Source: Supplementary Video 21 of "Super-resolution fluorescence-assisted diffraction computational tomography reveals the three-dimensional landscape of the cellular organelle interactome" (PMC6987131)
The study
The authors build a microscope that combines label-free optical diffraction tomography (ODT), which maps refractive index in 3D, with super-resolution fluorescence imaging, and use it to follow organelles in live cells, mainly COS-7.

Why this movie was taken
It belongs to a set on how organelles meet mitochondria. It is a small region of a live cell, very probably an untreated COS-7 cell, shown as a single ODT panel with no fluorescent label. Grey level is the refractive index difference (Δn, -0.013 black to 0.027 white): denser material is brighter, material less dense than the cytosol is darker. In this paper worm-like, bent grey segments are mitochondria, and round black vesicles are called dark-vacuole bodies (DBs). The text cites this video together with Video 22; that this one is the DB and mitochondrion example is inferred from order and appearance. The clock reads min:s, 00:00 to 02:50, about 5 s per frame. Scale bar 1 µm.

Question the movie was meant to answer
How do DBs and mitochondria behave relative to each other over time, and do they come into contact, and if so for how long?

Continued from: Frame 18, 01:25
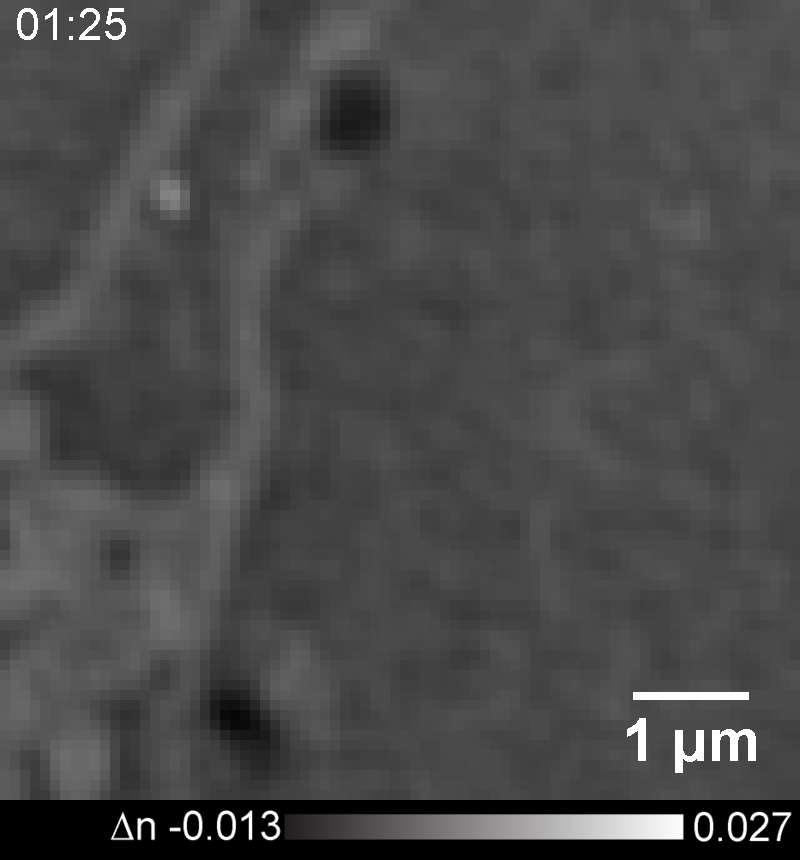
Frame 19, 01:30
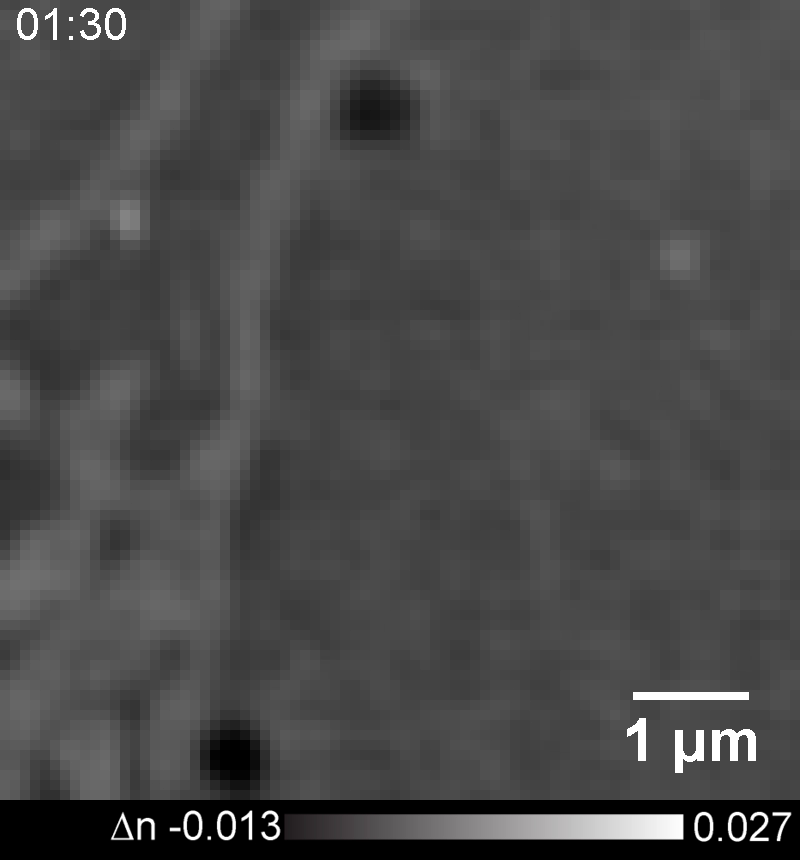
The long mitochondrion is continuous again past the point where it seemed broken, so the gap in the last note was probably a sharp bend or a segment briefly out of focus, rather than fission. Refusion within 5 s is possible but less likely. The upper DB moves about 0.2 µm sideways as the tubule smooths out, and their gap stays near the resolution limit. This association has now lasted about 50 s without needing to mark a division site.

The lower DB is round again, making lasting deformation unlikely. It moves about 0.3 µm farther from the crowd but stays at the end of the thin process, which supports a repeated or weakly held contact without proving a tether.

A mitochondrion in the crowd extends a blunt branch about 1 µm into the cytosolic pocket. At roughly 0.2 µm/s, motor pulling is likely, though a mitochondrion coming into focus could look similar. The other long mitochondrion straightens and shifts sideways, and its neighbouring granule moves with it, perhaps through shared cytoskeletal movement.

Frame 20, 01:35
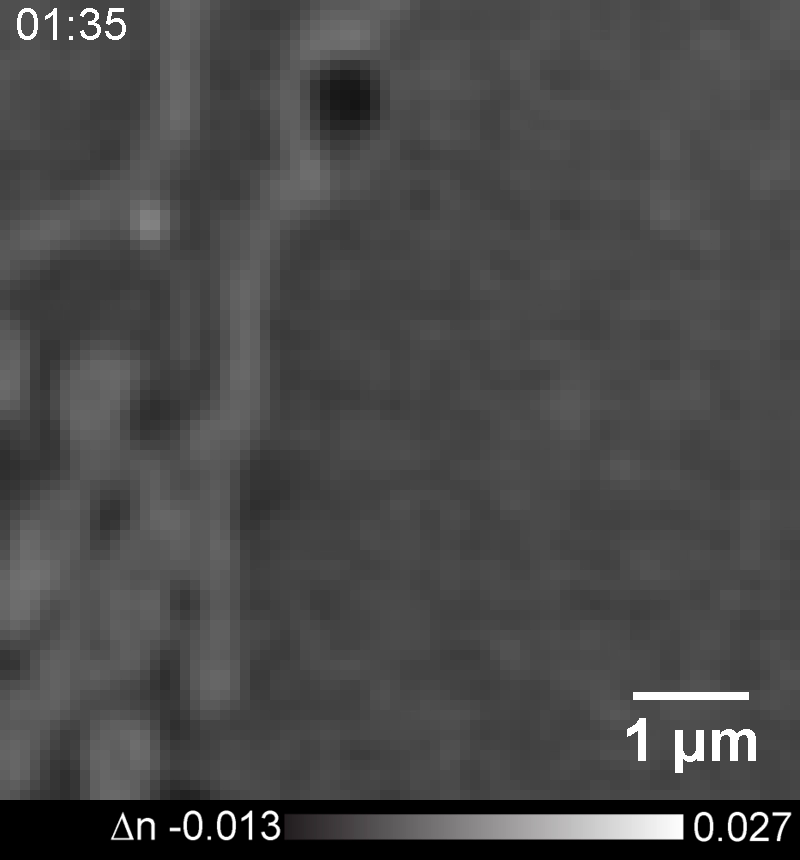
The two DBs now behave differently: the upper one keeps its spacing from the long mitochondrion, while the lower one leaves the thin process. The upper DB moves about 0.3 µm toward the mitochondrion, which bends around it so that the DB sits in a shallow pocket. The DB does not come closer, however: its centre stays about 0.5 µm from the tubule's axis, as it has since 00:40, roughly the sum of their radii. Holding that spacing for about 55 s through repeated changes in the tubule's shape favours a sustained association. Tethers could hold the DB there, but it could also be pressing into a tubule bent by other forces.

The lower DB is no longer at the process's end. A dark patch at the field edge, at least 0.5 µm away, is probably its rim. The process stays behind with a blunt, slightly denser end, as at 01:05, so this contact again appears weak or incidental.

The other long mitochondrion bends sharply, probably as pulling on it changes. The crowd's new branch remains, now rounded and thicker, making a brief focus effect less likely.

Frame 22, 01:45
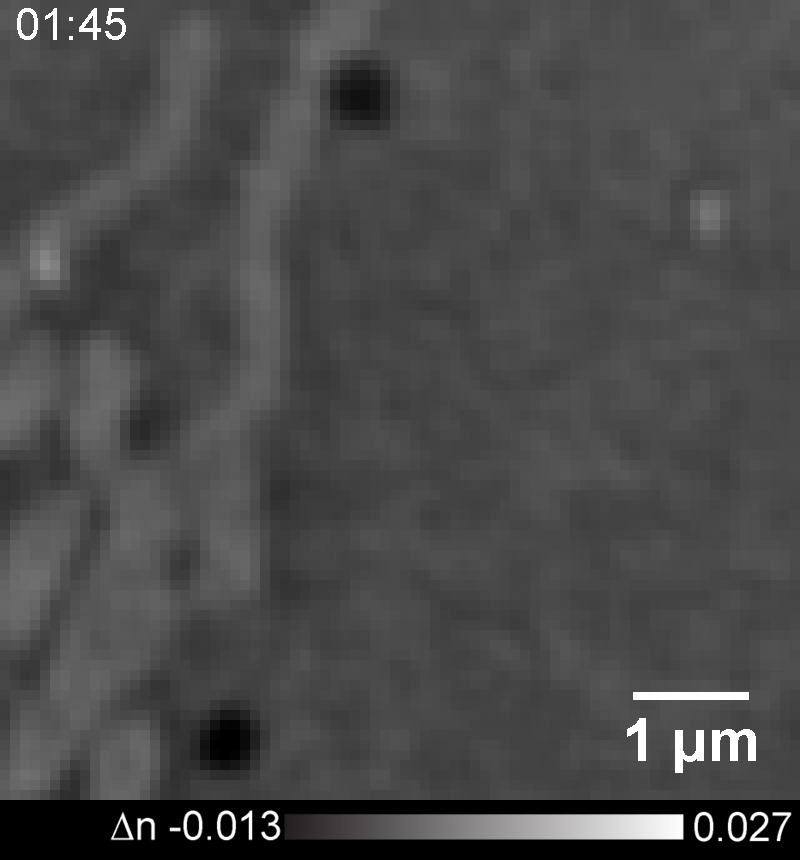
The upper DB keeps its place beside the long mitochondrion even after the pocket in the last note disappears. By 01:40 the tubule has straightened and the DB has slipped about 0.2 µm along it; by 01:45 the DB has moved back by a similar amount. Their gap remains close to the resolution limit, extending the association to about 65 s. The DB therefore does not need a pocket to stay there, so a flexible tether or shared track fits better than simple caging by the bend.

The lower DB returns by 01:40, supporting the earlier reading of its rim at the field edge, but does not regain contact with the thin process. The process swells at its end while about 0.3 µm away, then shortens by roughly 0.7 µm as the DB moves 0.25 µm toward it. Lost tension or motor-driven retraction could explain this, with matrix collecting in the tip.

The granule travels about 1.2 µm along the other long mitochondrion, consistent with transport on a shared microtubule. By 01:45 that mitochondrion shows a rounded far end, where it had previously run out of the field. It may have retracted or separated from a part outside the field; a focus change is also possible.

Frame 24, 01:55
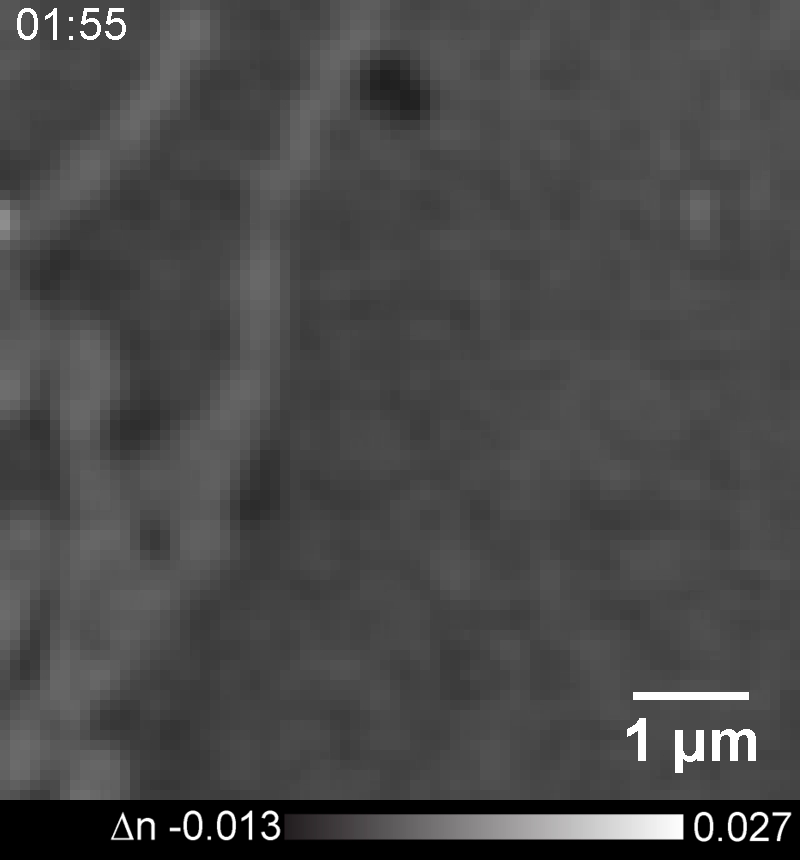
The upper DB and the long mitochondrion now shift sideways together, extending their association to about 75 s. The DB moves about 0.2 µm by 01:50 and slightly farther by 01:55, while the neighbouring part of the tubule swings a similar distance and the gap stays near the resolution limit. The tubule's lower part moves the opposite way, so whole-field drift cannot explain this pairing; a tether or shared cytoskeletal support fits better.

The DB also becomes oblong and continues a slow fade: its darkness relative to cytosol is now only about two thirds of that at 00:45, at a similar width. Its lumen may be becoming denser, or the DB may be leaving the focal plane. If the latter, its closeness to the tubule is only sideways and is weaker evidence for contact.

The lower DB stayed fully dark until last seen and is gone by 01:50, having left either the field or the focal plane, so its contact with the thin process cannot be followed. The process's blunt end folds against the crowded mitochondria and stays there, leaving a small cytosolic pocket between them. Their outlines now merge, but overlap or close contact could look like fusion.

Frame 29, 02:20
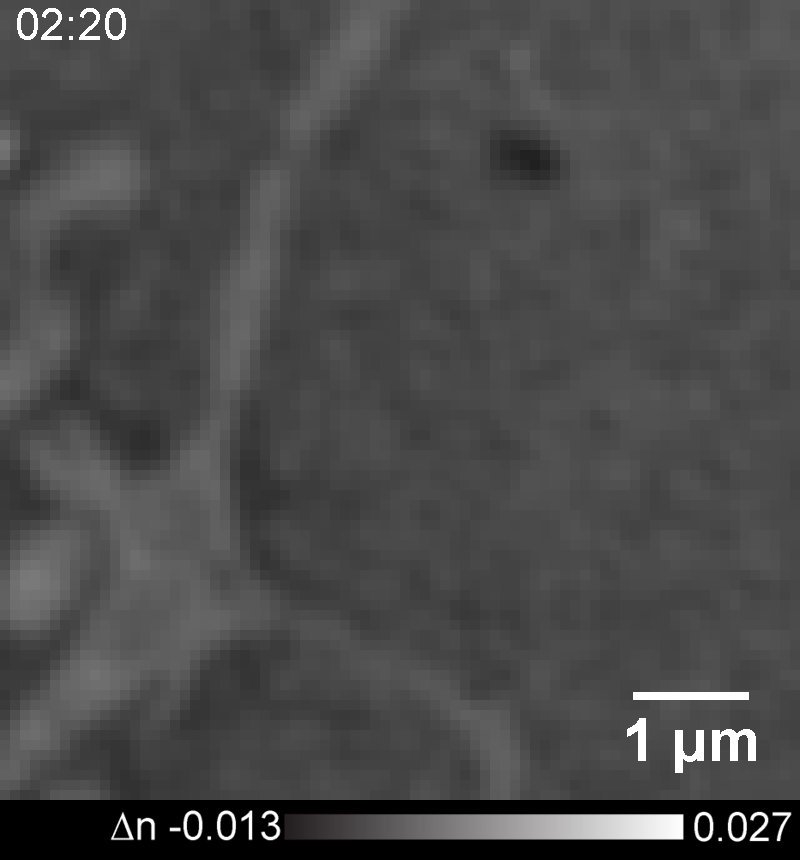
The upper DB finally separates from the long mitochondrion after an apparent tug, ending an association of about 90 s. By 02:05 the DB has moved about 0.7 µm outward and the tubule has kinked sharply toward it, with no resolvable gap. By 02:10 a narrow gap shows beside a thickened bulge; by 02:15 the tubule has straightened away, leaving over 1 µm of cytosol. Local stretching and then recoil favour a tether that held under load and let go over a simple shared track, though cytoskeletal forces could have pulled both. The DB's brief return to a round shape argues against lasting deformation. Stable mitochondrion–lysosome contacts in human neurons average about 88 s (PMC7985376), so this duration is plausible for tethering, although the DB is not shown to be a lysosome.

The cytosolic pocket closes by 02:15 as a thin process, probably mitochondrial, extends about 2.8 µm from that junction. At 0.5 µm/s or more, this fits kinesin-driven mitochondrial tubulation, as known in COS-7 cells (PMC7478960), unless the process came into focus; a very faint strand lies in the nearby cytosol at 02:00 and 02:05. By 02:20 the process curves. Fusion at the junction remains unproven.

The other long mitochondrion's already free end draws back by about 1 µm between 02:05 and 02:10, probably by retraction.

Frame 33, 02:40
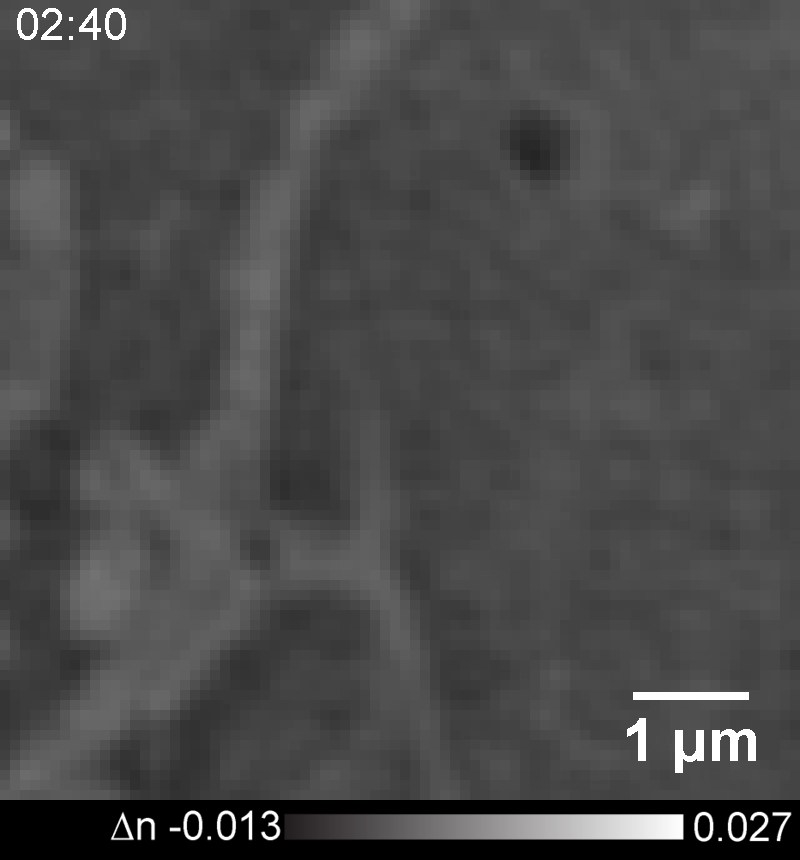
The upper DB stays free, so its release from the long mitochondrion was lasting enough to matter. About 1.2 to 1.5 µm of cytosol separates them. The DB first keeps creeping outward in shrinking steps, from about 0.1 µm to 0.05 µm per 5 s by 02:35, then moves back about 0.2 µm by 02:40. A fading pull or relaxing cytoskeleton could explain the slowing, followed by random motion or loose anchoring; there is no directed run and no recapture. It is round again at 02:40, so its oblong outline was temporary.

The main activity is now in the thin process. It kinks at 02:25, and a faint strand about 2.3 µm long rises from the bend by 02:30, forming a clear three-way junction by 02:35. The junction moves roughly 0.5 µm toward the crowd, and the strand's visible length nearly halves by 02:40. Motor-driven branching is possible, but a strand shifting through focus would look similar. Three-way junctions are typical of ER in other cells, but ER tubules give almost no refractive-index contrast in this study's ER-labelled movie. The process is nearly as dense as the long mitochondrion, so a mitochondrial tubule is more likely.

The other long mitochondrion uncurls and its blunt end swings away, probably as tension on it changes.

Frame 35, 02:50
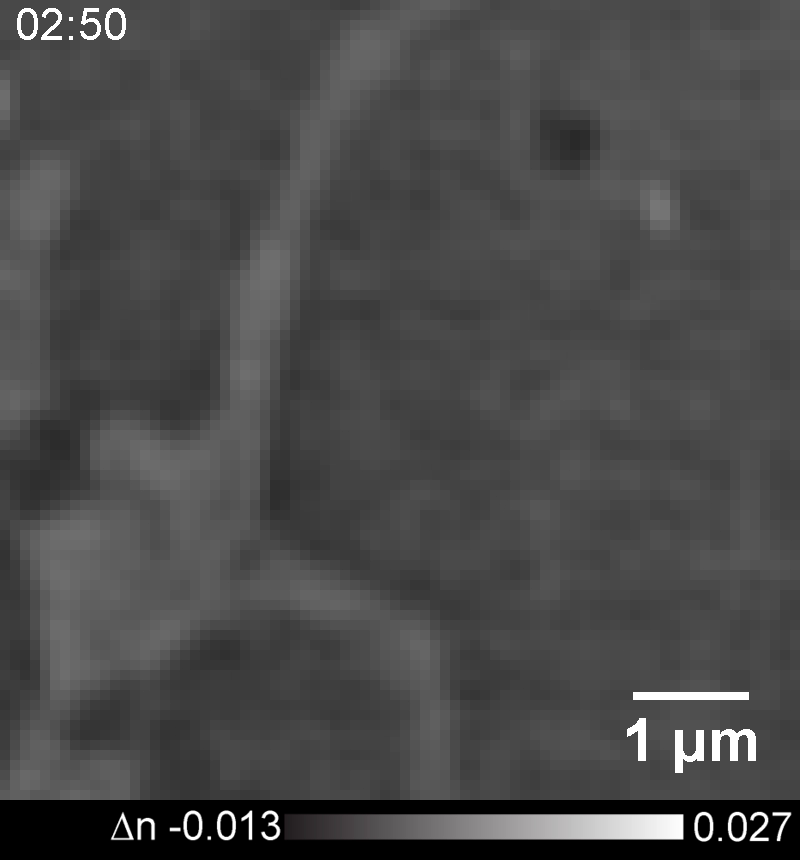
The upper DB is still free when the movie ends, about 35 s after release, with no sign of recapture. It moves about 0.25 µm and then 0.15 µm, still well over 1 µm from the long mitochondrion. Its darkness is now about half that at 00:45, and it looks slightly smaller. A change in its contents, shrinkage or gradual loss of focus could explain this; in another movie of this study a tracked DB also fades after leaving the crowded part of the cell. A dense granule sharpens beside it, probably coming into focus, and moves about 0.45 µm, but the two stay about 1 µm apart and do not associate.

The thin process loses its side strand. Only a stub remains at 02:45, and by 02:50 the process is a smooth, thicker arch, its bend about 0.7 µm from the former junction. Retraction or focus loss would both fit. The arch is about as wide as the long mitochondrion and nearly as dense, again favouring a mitochondrial tubule over ER. Its base closes up against the crowded mitochondria, which regroup into a broad mass; overlap could explain their merged outlines.

Overall, DB–mitochondrion encounters range from seconds to one association of about 90 s, probably tethered but reversible. Proximity alone cannot prove molecular contact.

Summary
Mitochondria and dark-vacuole bodies (DBs), vesicles less dense than cytosol, share a patch of cytoplasm where both keep moving, probably along microtubules. Two DBs start near a swollen mitochondrial tip at 00:00. The lower DB touches the tip and a neighbouring flank for seconds, then repeatedly meets and leaves the thin process drawn out from the tip (00:45 to 01:35). It is gone by 01:50.

The upper DB runs beside the long mitochondrion after 00:25, reaches its flank by 00:40 and stays close for about 90 s. It first travels along the tubule, then lingers while the tubule bends and straightens. The pair appears to tug at 02:05 and parts by 02:15. The DB stays free to 02:50, having slowly lost about half its darkness since 00:45.

The mitochondria kink, stretch and retract, probably as motor pulling and tension change. An apparent break at 01:25 is gone by 01:30, so fission is not shown. The other long mitochondrion shows a free end from 01:45, which draws back by 02:10. A thin process, probably mitochondrial, extends by 02:15.

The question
The movie answers partly. DBs and mitochondria come close repeatedly, mostly for seconds: the lower DB meets a neighbouring flank at 00:20 to 00:25 and the thin process at 01:15 to 01:30. One association lasts about 90 s, from 00:40 to about 02:10. Throughout it the DB's centre stays about 0.5 µm from the tubule's axis, roughly the sum of their radii. Shared sideways movement (01:50 to 01:55) and the tug and separation (02:05 to 02:15) suggest a reversible tether. By 02:50 more than 1 µm of cytosol separates the pair. Molecular contact is not shown, because tethering gaps are below the resolution, nothing labels tethers or microtubules, and the fading DB may have been leaving the focal plane. Two DBs in one region, sampled every 5 s, cannot give typical durations.

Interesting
1. The upper DB advances about 3 µm between 00:35 and 01:20, mostly while keeping a constant spacing from the mitochondrion. Its contact may slide or re-form, or both organelles may share a microtubule. ER could also bridge them unseen: in this study's ER-labelled movie, ER tubules loop around DBs beside mitochondria. Confidence is moderate for the movement and low for the mechanism. Labelling microtubules and ER, a split-fluorescent contact reporter and mild nocodazole would separate these.

2. The mitochondrion kinks toward the DB at 02:05 and straightens away by 02:15, as if a loaded tether let go. Confidence is moderate, since the cytoskeleton could pull both. The roughly 90 s is close to the 88 s average for stable mitochondrion–lysosome contacts in human neurons (PMC7985376), but the DB's identity is unknown. Faster 3D imaging, pulling the DB with optical tweezers, and altering candidate tethers or Rab7 after identifying the DB with endolysosomal markers would test it.

3. A thin process extends about 2.8 µm by 02:15, and a side strand gives it a three-way junction at 02:35 that is lost by 02:50. It is nearly as dense as the long mitochondrion, whereas labelled ER tubules give almost no contrast in this study, so a motor-pulled mitochondrial tubule, as known in COS-7 cells (PMC7478960), is more likely than ER. Confidence is moderate. Two-colour ER and mitochondrial labels would settle it; kinesin inhibition would test the pulling.

4. The upper DB fades steadily while the lower DB stays fully dark until lost. Its lumen could be changing, or it could be moving out of the focal plane. Confidence is high for the fading and low for its cause; full 3D stacks would tell these apart.

